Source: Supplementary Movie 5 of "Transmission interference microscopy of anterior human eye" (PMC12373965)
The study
The authors image the living human eye label-free and without contact. Near-infrared light (850 nm) scattered back from the sclera lights the cornea and lens from behind; transmitted and diffracted light interfere, so structures can look dark or bright depending on their position relative to focus.

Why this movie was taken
It compares two ways of imaging the corneal stroma in vivo. Left: a static diagram of the set-up, with two cameras at different defocus recording two optical phases simultaneously. Middle: "single phase (microscopy)". Right: "2 phase (tomography)", made by subtracting the phase frames, then enhancing the weak signal with a neural network trained on full-field OCT data. Grey level is optical contrast, not a dye. In the matching figure a blue arrow marks a stromal nerve; the red arrowheads are not explained in the available text. The subject and frame interval are not stated; the eye can move during recording. Only about 15 frames are distinct. Scale bars 100 µm.

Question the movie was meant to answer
How does the same stromal region look in single-phase and two-phase imaging, and which structures can be seen in each?

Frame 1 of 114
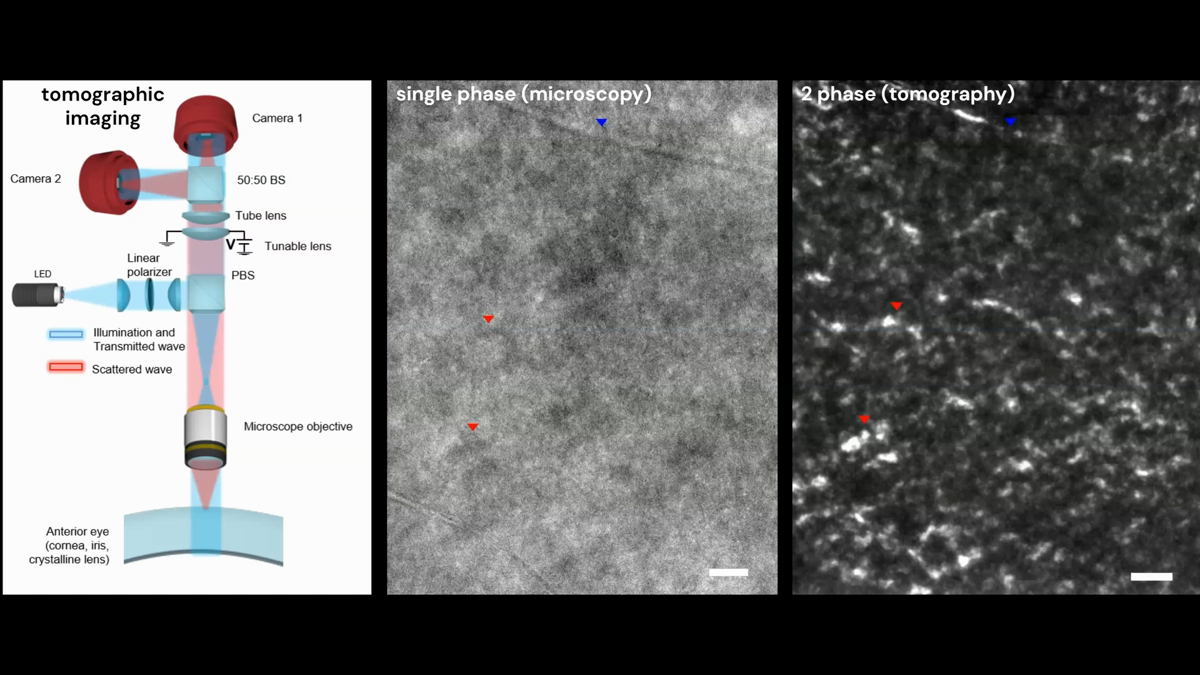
The corneal stroma is the transparent, load-bearing layer of the eye. Its collagen fibrils are packed into lamellae so regularly that light scattered sideways largely cancels, and it contains no blood vessels. Between the lamellae lie keratocytes, flat, branched cells that maintain the matrix and in healthy cornea are mostly quiescent. Sensory branches of the trigeminal nerve cross this layer on their way to the epithelium, supporting the blink reflex and epithelial upkeep. The experiment asks which of these weakly contrasting parts show up in one optical phase and which need two.

Here the stroma is transmitting light well. In single phase it is a nearly uniform mottled field, crossed by faint lines near the blue-marked nerve and at the lower left, and no cell stands out at the red arrowheads. In two-phase imaging, the same region resolves into scattered compact or elongated bodies, many about 20–50 µm long, on a darker matrix; these are probably keratocyte bodies or nuclei, some perhaps overlapping. A bright linear segment beside the blue arrow fits the nerve. Finer strands could be cell processes, thin nerves or lamellar texture, and network enhancement makes their exact shapes and brightness uncertain. One frame cannot show whether any cell is activated.

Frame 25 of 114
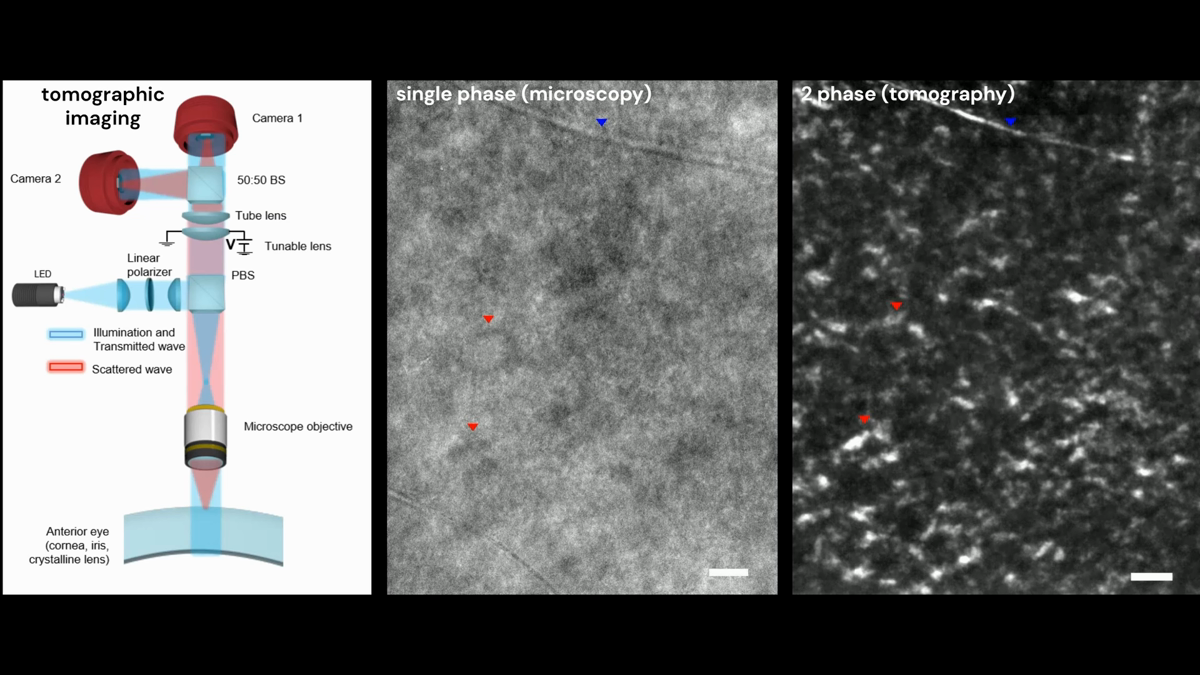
The stromal nerve now reads as one continuous fibre: the short segment beside the blue arrow extends past it as a nearly straight line more than half a millimetre long in two-phase imaging, and its course is also sharper in single phase. The axons did not grow. A nerve lying slightly oblique to the lamellae would show more of its length as the imaged depth shifts a little. The eye may have moved or the focus may have been stepped; nothing in the movie says which, but sideways the tissue has shifted by only about a micrometre.

The probable keratocytes support this. Most hold their positions relative to one another, but the body under the upper red arrowhead fades while others, including one to its right, brighten or lengthen. Flat cells at slightly different depths would trade contrast like this without migrating or activating, though the network may exaggerate the changes.

Single phase still shows none of these cells clearly. It does show fine lines at the lower left, possibly thin nerves or lamellar folds, with no obvious two-phase counterpart.

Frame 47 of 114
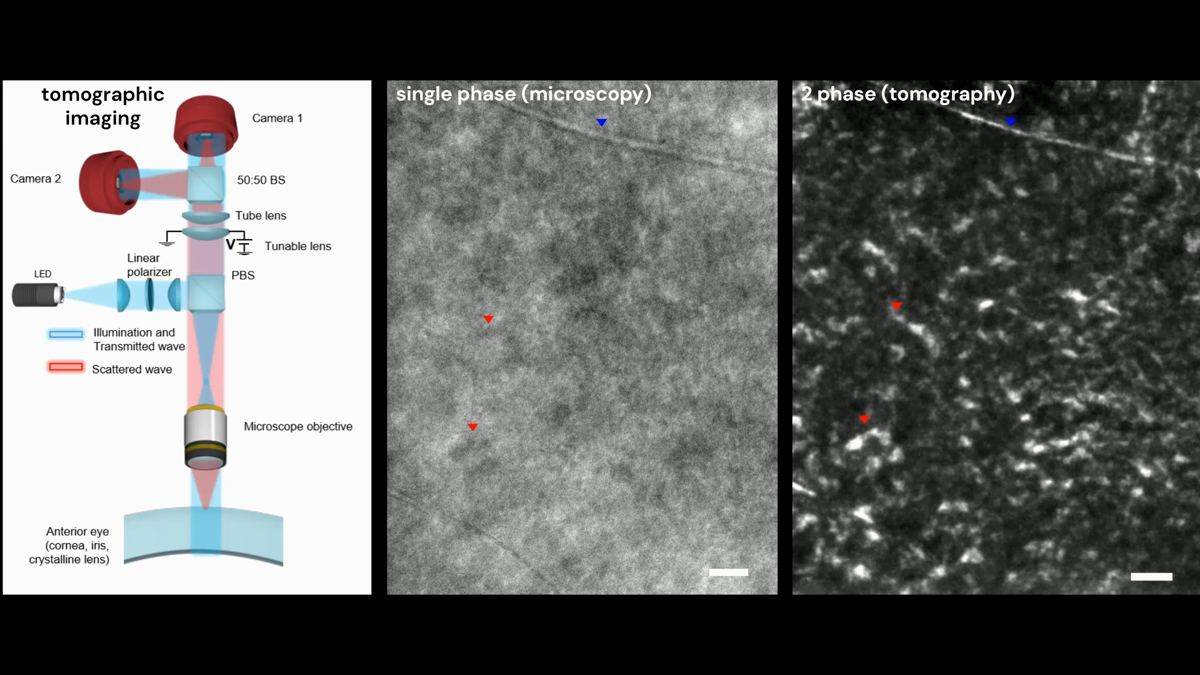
The stroma keeps its architecture while the optical section through it probably continues to drift slightly in depth. In two-phase imaging, the nerve weakens at its upper-left end and fills in toward the right edge. A change that slides along a fixed course fits a slightly oblique fibre crossing a thin section. Single phase shows the nerve more clearly too, as a paired dark and bright line, so a fibre this large and continuous does not need the second phase.

Beside the upper red arrowhead, a compact body brightens and then lengthens into a curved form whose bright part is roughly 100 µm long, and a fainter strand now joins it to the arrowhead, about 150 µm in all. That is long for one keratocyte body, so it is probably a cell with a process entering focus, or neighbouring cells that blend together. Other bodies fade or shorten while most keep their places, which argues against migration or a shared activation response. Single phase shows no matching change.

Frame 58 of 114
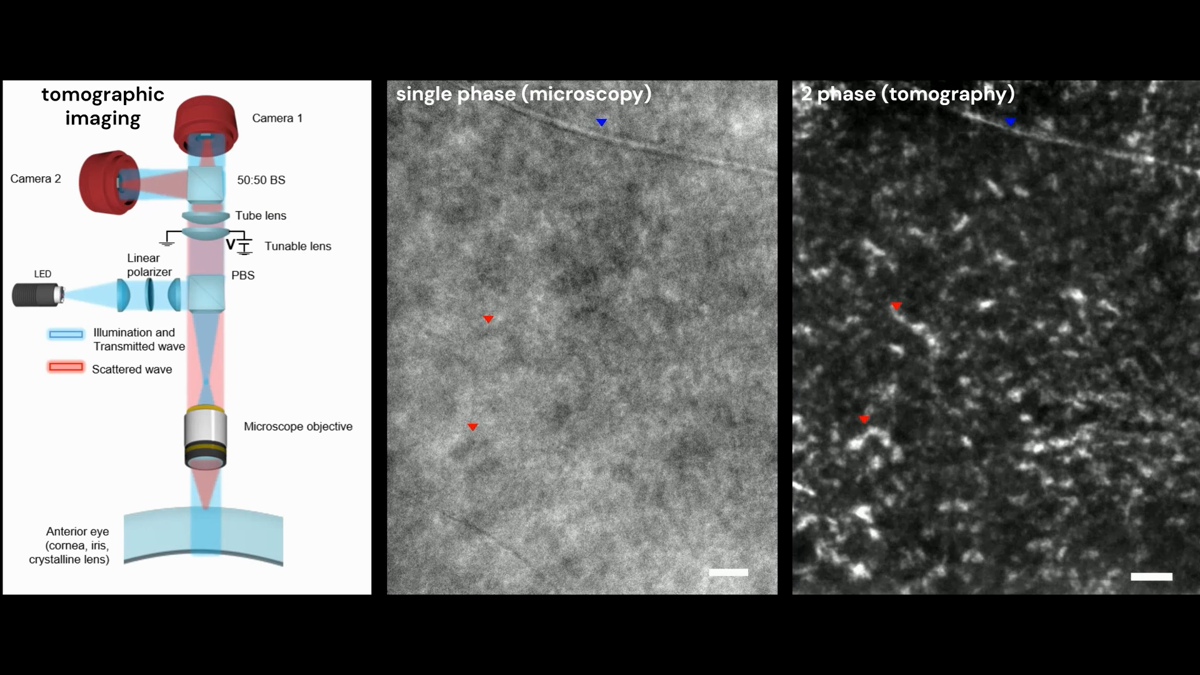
The keratocyte network stays in place while a slightly different depth of stroma probably comes into focus. In two-phase imaging, most bodies keep their relative positions, but many toward the right and in the lower part of the field dim, and the row of bright bodies at the lower right looks more beaded. The curved form by the upper red arrowhead keeps its length of about 150 µm, but its far half gains a separate bright spot. That favours neighbouring keratocytes, or a cell body plus processes, over one body. A faint strand also appears below a bright body to its right, possibly a process entering the section. Neither shows that a cell grew.

In two-phase imaging the nerve loses more contrast at its upper-left end and becomes broader and softer there, while its right end still gains, so the visible part keeps sliding along the fibre. Single phase shows the nerve a little more strongly than before, so the two views do not weaken together. The fine lower-left line loses its bright upper-left stretch and is now mainly dark further along, which is consistent with a thin oblique structure passing through focus. The cells remain unresolved in single phase.

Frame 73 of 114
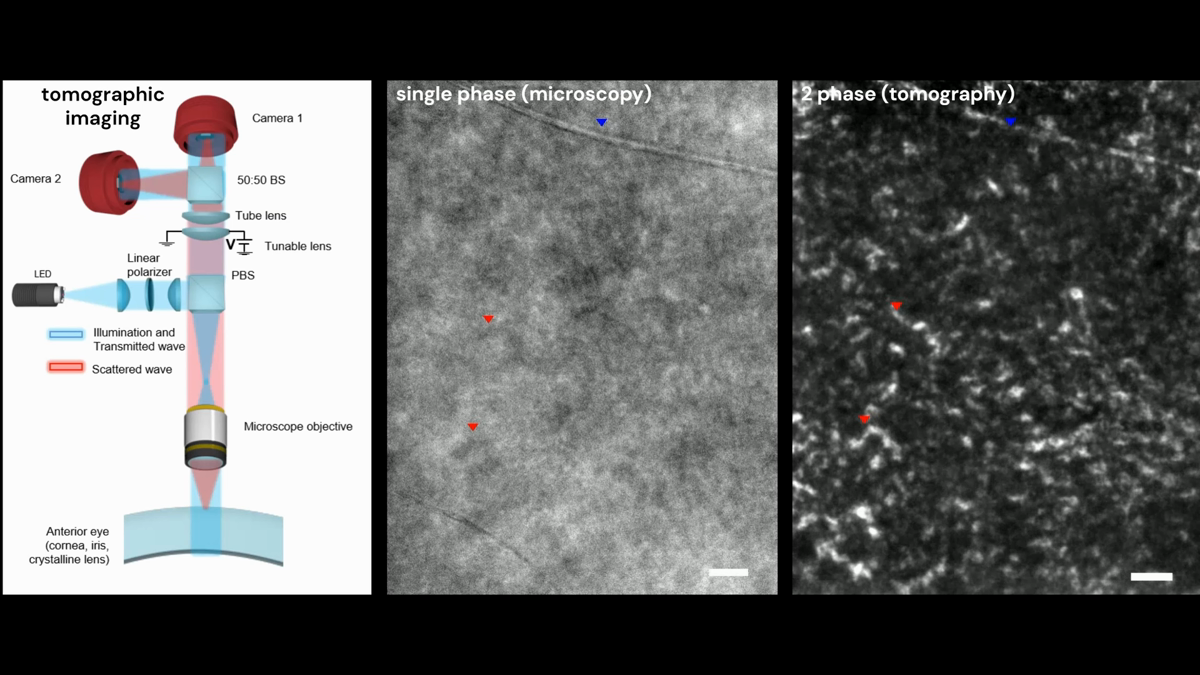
The stroma is probably still drifting slowly through the optical section, which now passes through more of the thin connections and less of some cell bodies. In two-phase imaging, the curved form by the upper red arrowhead separates into a fine strand and at least two compact bodies, with a forked end. This strengthens the reading of neighbouring keratocytes joined by processes. The branched form below the lower arrowhead thins, and a body just above it sharpens.

The strand under the bright body to the right is now clearer and roughly 100 µm long, so it could be a keratocyte process or a thin nerve. Nearby bodies dim in place, arguing against migration.

In two-phase imaging the nerve becomes dimmer and more broken, and what remains near the blue arrow lies slightly to one side of its earlier course. In single phase it stays continuous and as strong as at any point so far. Loss of the fibre itself is therefore unlikely; focus and subtraction better explain its gaps. The lower-left line in single phase has become a dark line along most of its length, the reverse of the bright core it began with, as expected of a thin transparent structure changing focus. Single phase still resolves no keratocytes clearly.

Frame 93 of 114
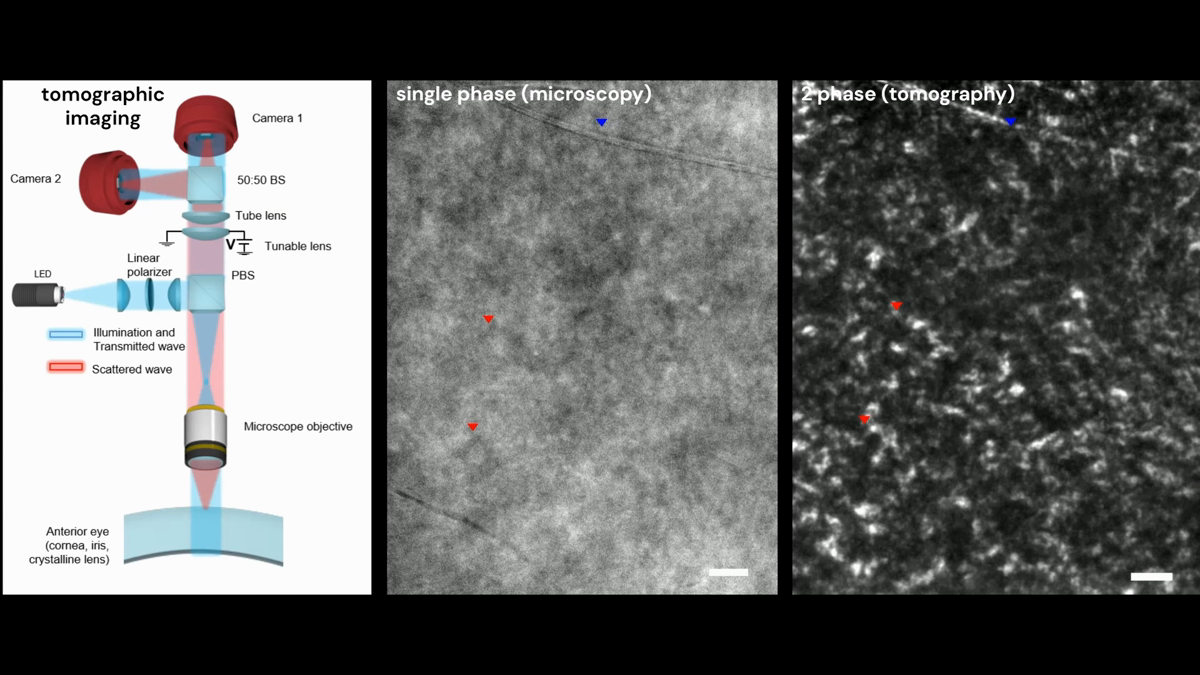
The optical section has probably kept moving through the stroma in one direction: in both views the tissue pattern looks less like the early frames with every step and never returns toward them. In two-phase imaging, the nerve's right-hand stretch fades to fragments. The bright part just upper-left of the blue arrow is not its old core returning. The core has nearly gone there, and the bright band lies roughly 10 µm to one side with a faint parallel line beside it, so these may be the fibre's defocused edges or a neighbouring bundle. Single phase still traces the nerve without a break, now as a thinner bright core between dark lines, so its axons have not been lost.

The lower-left line regains its upper-left stretch, but with opposite contrast: bright-cored in the first frames, now dark. A thin oblique nerve or fold would invert this way on passing through focus. A second thin line has come into view in single phase above the nerve, converging toward it at the upper left; it could be a branch.

The probable keratocytes stay in place but trade contrast. The strand under the bright body to the right breaks into short beads near that body while a thin oblique line further out gains contrast, which fits a process or nerve crossing the section obliquely rather than retracting. An elongated cell below the nerve softens at one end, and several central bodies brighten. Single phase still resolves none of them clearly.

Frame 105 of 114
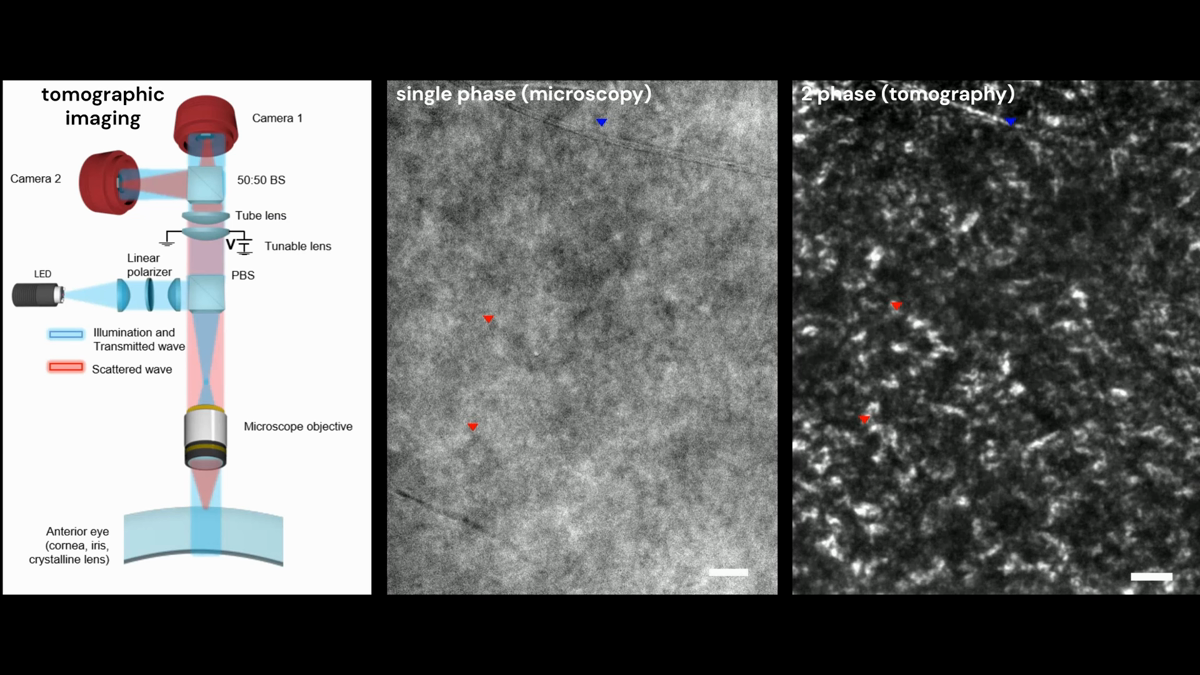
The stroma keeps the same cellular layout while the optical section probably makes another shift in depth, smaller than the previous one. In two-phase imaging, the elongated body below the nerve, softened at one end at frame 93, regains a cleaner outline in the same place. It stays about 60 µm long and 20 µm wide, which fits a cell near focus and gives no sign of swelling or damage. A faint oval outline just below it becomes clearer; it could be the edge of a flat keratocyte or neighbouring processes that happen to form a ring. The bright bodies in the centre hold their positions and become slightly brighter, so there is no sign of migration.

The displaced band just upper-left of the blue arrow stays bright in two-phase imaging, while the nerve toward the right edge fades further. Single phase traces the nerve across that gap, though its bright core and dark borders are now thinner and fainter, so its contrast also depends on focus. The dark lower-left line and the second thin line above the nerve persist too, while the keratocytes remain unresolved there.

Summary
The corneal stroma stays transparent because its collagen lamellae are so regular; quiescent keratocytes maintain this matrix, and sensory nerves cross it. Over the movie its layout stayed stable while the section imaged probably moved through it in one direction: in both views each new image resembles the first one less, with almost no sideways movement. The movie does not say whether the eye drifted or the focus was stepped. The file repeats only ten distinct images and the interval is unknown, so times are frame numbers.

At frame 1 two-phase imaging showed many probable keratocytes and only a short nerve segment. By frames 25–47 the nerve read as a long continuous fibre. From frame 58 its core faded, first at the upper left, and by frame 93 it was mostly fragments, with a bright band about 10 µm beside its old course near the blue arrow. Cells traded contrast in place: the curved form by the upper red arrowhead lengthened (by 47), then separated into bodies and a strand (73). In single phase the nerve was strongest around frames 58–73 and thinner by 105; the lower-left line changed from bright-cored to dark; a second thin line, perhaps a branch, appeared above the nerve by 93. These changes fit a depth shift better than growth, migration or injury, although network enhancement may exaggerate them.

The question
The movie answers this partly. Single phase shows the large nerve, faintly at frame 1 and continuously from about frame 25 to the end, including where two-phase imaging loses it. It also shows the finer lines, but no keratocyte can be picked out by eye. The cells are not absent from it: once the panels are aligned, the bright two-phase bodies match slightly raised brightness in single phase (correlation about 0.2–0.25 for the same moment in most frames, against 0.02 for a mirrored control), but most are no brighter than the surrounding mottle. Two-phase imaging lifts these bodies out of the mottle and gives the nerve strong contrast at frames 25–47. The two are complementary, but they may not show quite the same depth: from about frame 70 the single-phase image matches an earlier two-phase image better than the simultaneous one. The nerve surviving in single phase may therefore reflect its focus or greater depth of field as well as the nerve's size. The movie cannot separate what subtraction contributes from what the network contributes, nor confirm cell identity or the red arrowheads' meaning.

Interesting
1. The lower-left line in single phase reverses contrast along its length, from bright-cored (frame 1) through near-vanishing at its upper-left end (58) to dark (93). That supports a thin transparent structure lying obliquely through focus, such as a nerve or a fold between lamellae; I am unsure which. A depth stack, with confocal imaging of the same site, would test this.

2. Bodies by the upper red arrowhead seem joined by fine strands (frames 47–73). In other work, keratocytes form networks coupled by gap junctions (PMC7029045), so this could be part of one. Confidence is moderate for neighbouring cells and low for real connections. Unenhanced depth stacks in vivo, then membrane and connexin 43 labelling in donor cornea, could test it.

3. Bodies below the nerve are weakly aligned close to the nerve's own direction at frames 36–47 and lose that alignment by frame 73, while those at the lower right keep a nearly constant direction. Cells and nerve may follow the same collagen lamellae, with the section later entering others. Bodies look sparser near the nerve only in the early frames, so density is not a stable difference. Confidence is low. Second-harmonic imaging of collagen in donor cornea, with depth-registered cell orientation in vivo, would test this.

